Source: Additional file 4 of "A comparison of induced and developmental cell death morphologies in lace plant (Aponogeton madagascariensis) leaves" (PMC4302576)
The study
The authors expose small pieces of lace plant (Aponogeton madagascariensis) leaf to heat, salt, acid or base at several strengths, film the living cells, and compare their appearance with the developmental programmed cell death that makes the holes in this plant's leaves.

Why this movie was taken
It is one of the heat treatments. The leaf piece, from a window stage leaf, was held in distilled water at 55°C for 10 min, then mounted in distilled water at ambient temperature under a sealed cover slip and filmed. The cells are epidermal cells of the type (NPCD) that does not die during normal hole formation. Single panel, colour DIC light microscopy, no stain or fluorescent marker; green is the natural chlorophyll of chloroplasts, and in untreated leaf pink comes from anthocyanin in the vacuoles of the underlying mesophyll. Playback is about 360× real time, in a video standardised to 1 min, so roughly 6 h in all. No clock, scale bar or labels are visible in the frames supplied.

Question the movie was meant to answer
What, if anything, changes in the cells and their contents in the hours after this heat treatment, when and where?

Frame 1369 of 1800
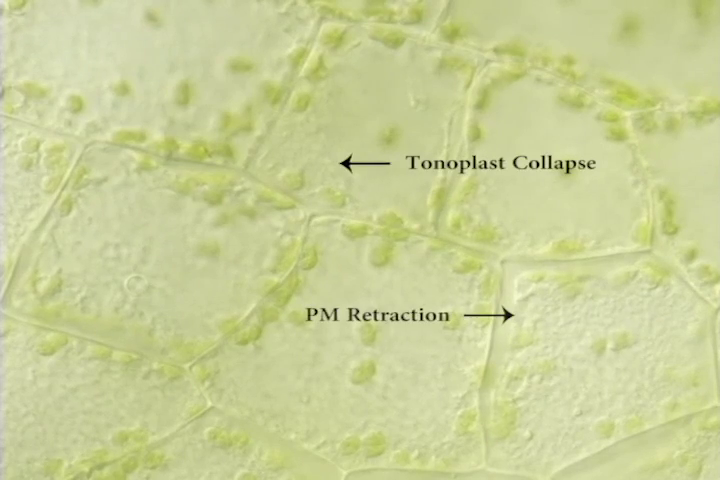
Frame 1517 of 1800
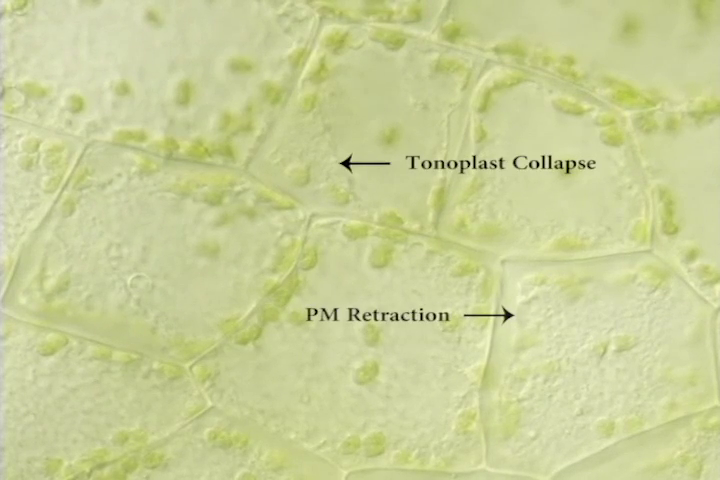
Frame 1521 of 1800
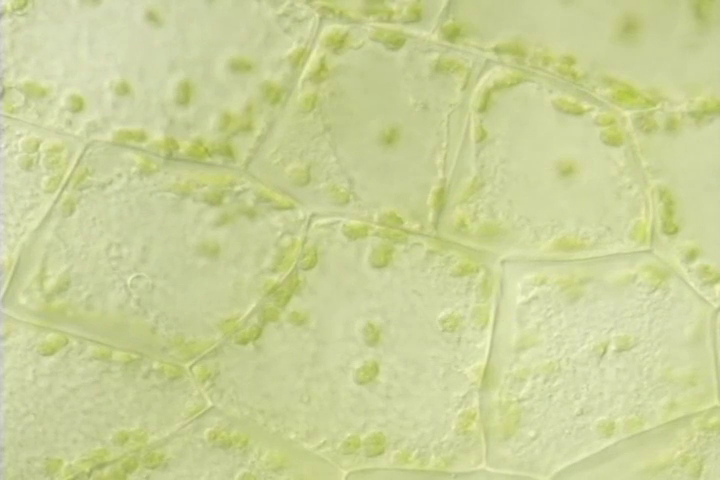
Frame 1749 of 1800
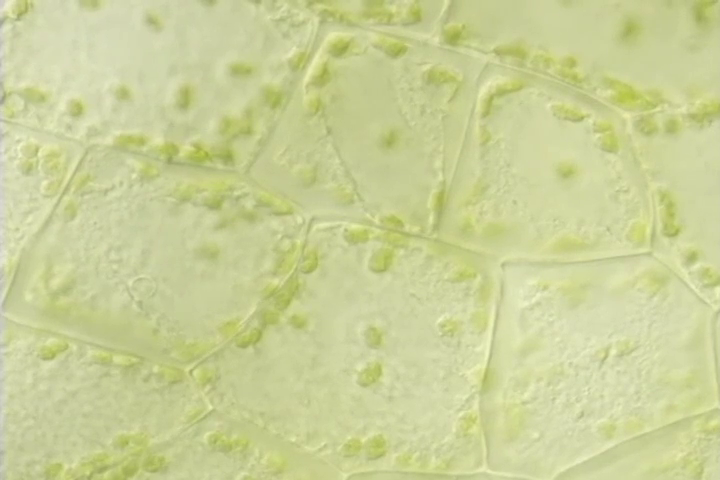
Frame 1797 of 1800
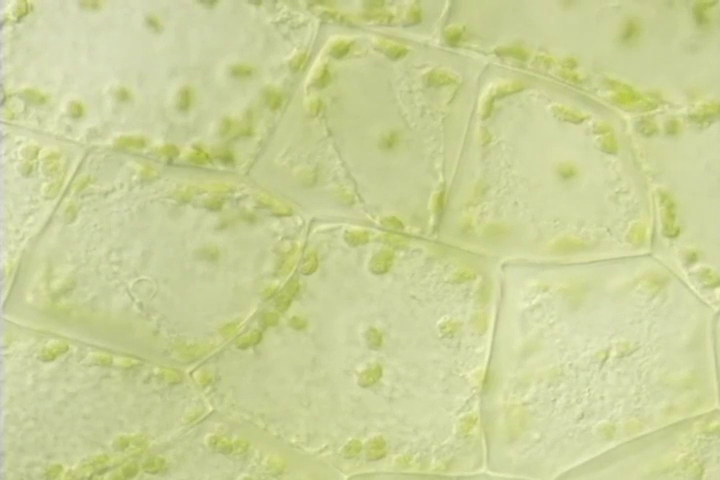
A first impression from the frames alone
Adjacent cells fail in two different shapes: a narrowing vacuolar space versus whole-protoplast retraction. Seen: the upper central cell develops a thick granular zone on its left, then a wedge at its upper right, around a smooth interior that narrows to a tapering space with a beaded, nearly continuous edge. The lower right cell instead shows granular contents across its face and a gap at the wall, with no comparable smooth compartment. Inference: in the upper central cell the tonoplast may have persisted while the vacuole lost volume to swelling cytoplasm, so the authors' 'collapse' may be deflation rather than rupture. Alternatively, clotted cytoplasm bounds an empty space. Neighbours given the same heating may thus differ in which membrane loses control first.

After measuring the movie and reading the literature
Heated neighbours all shrink; some lumens stay outlined
After heating, four of four leaf cells measured pulled away from their walls, and in two of five a smooth central space stayed outlined while shrinking by about half in section; one focal plane cannot tell whether the other three died differently or only hid that space.

Two things cannot be tested in this movie: whether the lower right cell hides a lumen at another depth after frame 1369, and whether any outline is a sealed membrane.

The shape described in the upper central cell is real. Granular cytoplasm thickens at its left, a wedge forms at upper right, and a smooth lumen narrows behind a beaded edge. Hand tracing gives 23.6k pixels at frame 1129 and 11.9k at 1795. Because focus drifts between 976 and 1366, I compared frame 400, at near-matched focus: smooth fraction falls from 0.79 to 0.37, and in the upper right cell from 0.82 to 0.41. With focus flat after 1366 both keep falling. Focus alone does not make this.

The contrast with the lower right cell is only half right. Wall gaps appear in 4 of 4 cells measured, the upper central one included, and they are visible by 1180 but not at 400. Retraction does not set the lower right cell apart. The lumen does, in this plane: 2 of 5 interiors keep an outlined smooth space and 3 of 5 do not. The lower right cell had a smooth area earlier (0.61 at frame 400) and lost it by 1366. Its granules depended strongly on focus at earlier refocusing. Yet its deep chloroplasts alone sharpen, 3.88 to 7.36, so that cell, or its tilt, truly changed; depth is not the whole answer.

I favour one shared, staggered shrinkage with depth partly deciding what shows, at about 60%. That neighbours lose different membranes first remains possible and unassayed.

Deflation of a surviving vacuole and clotted cytoplasm round an unsealed space are about equally likely in the upper central cell. In 3 mM HCl, lumens stay smooth after pigment is lost, in a treatment the authors say ends in collapse.

None of five other movies repeats the shape; only one 55 C movie exists. Two of two 45 C cells stay smooth, but the measure also fell in the control, which was refocused.

Figure 2D already labels this narrowed space as vacuole, its edge as tonoplast and the same cell's PM as retracted, at odds with the movie's 'Tonoplast Collapse' label. The text puts retraction after collapse; gaps precede the label here, though a label's time is presentation. Shrinkage after 55 C for 10 min is known in tobacco cells. What is left as new is a measured, still outlined, halved lumen in two cells of one movie: modest. A vacuolar dye with z-stacks would decide.

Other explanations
A. Upper central tonoplast persists and the vacuole deflates (about 40%, a statement on that cell, compatible with the best explanation). For: continuous edge, gradual shrinkage, no abrupt event seen; authors label 'Va' and tonoplast there. Against: no marker; anthocyanin already lost at the start. B. Clotted cytoplasm around an unsealed space (about 45%). For: 3 mM HCl lumens stay smooth after pigment loss, in a treatment the authors say ends in tonoplast collapse, so smoothness proves no membrane. Against: sharp continuous edge. C. Neighbours lose control of different membranes first (about 15%). For: 2 of 5 versus 3 of 5 split; lower right chloroplast shift. Against: 4 of 4 retract; no membrane was assayed. D. Focus drift alone (about 5% for the upper central narrowing). Against: matched-focus and flat-focus comparisons in 2 of 2 cells. For: focus does drift between 976 and 1366 in 4 of 4 cells, so timing before 1366 is not secure.

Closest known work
Nearest: PMC4302576 (source, opened), same cell with vacuole, tonoplast and PM labelled in Fig 2D; it gives no areas and no comparison of cells. Next: PMC8117276 (opened): tobacco BY-2, 55 C for 10 min, dye-shown PM permeabilisation within 10 min and ATP-independent protoplast shrinkage; same heating and shrinkage, different cells; no tonoplast marker in the passages read, vacuole rupture offered as explanation. PMC3466136 (opened at passages): developmental lace plant death, vacuole swelling, tonoplast rupture, PM collapse about 20 min later; here the visible lumen narrows instead. PMC7604285 (opened at passages): ion loss and shrinkage in dying plant cells, no vacuole shape. PMC1190192 (abstract only): tonoplast folding in osmotic stress. Left as new: the measured halving of an outlined lumen section in 2 cells of one movie, and wall gaps seen before the printed collapse label.

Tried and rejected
Smooth-area curves across 1369-1517: printed labels raise texture, so only unlabelled frames are used. Smooth fraction in the untreated control: it fell in 2 of 2 cells with refocusing and drift, so it is no clean control and the measure alone is not specific. Refocus steps at 187, 415, 493, 571 as a depth test: all precede the window; they show focus dependence only. Claim that lower right leads by about 150 frames: dropped as a firm number, since focus drifts over 976-1366. Claim that lower right is merely cut at another depth: narrowed, since its smooth area fell from 0.61 at a similar plane. Lower central gap and the two left-edge cells: not measured, not counted.

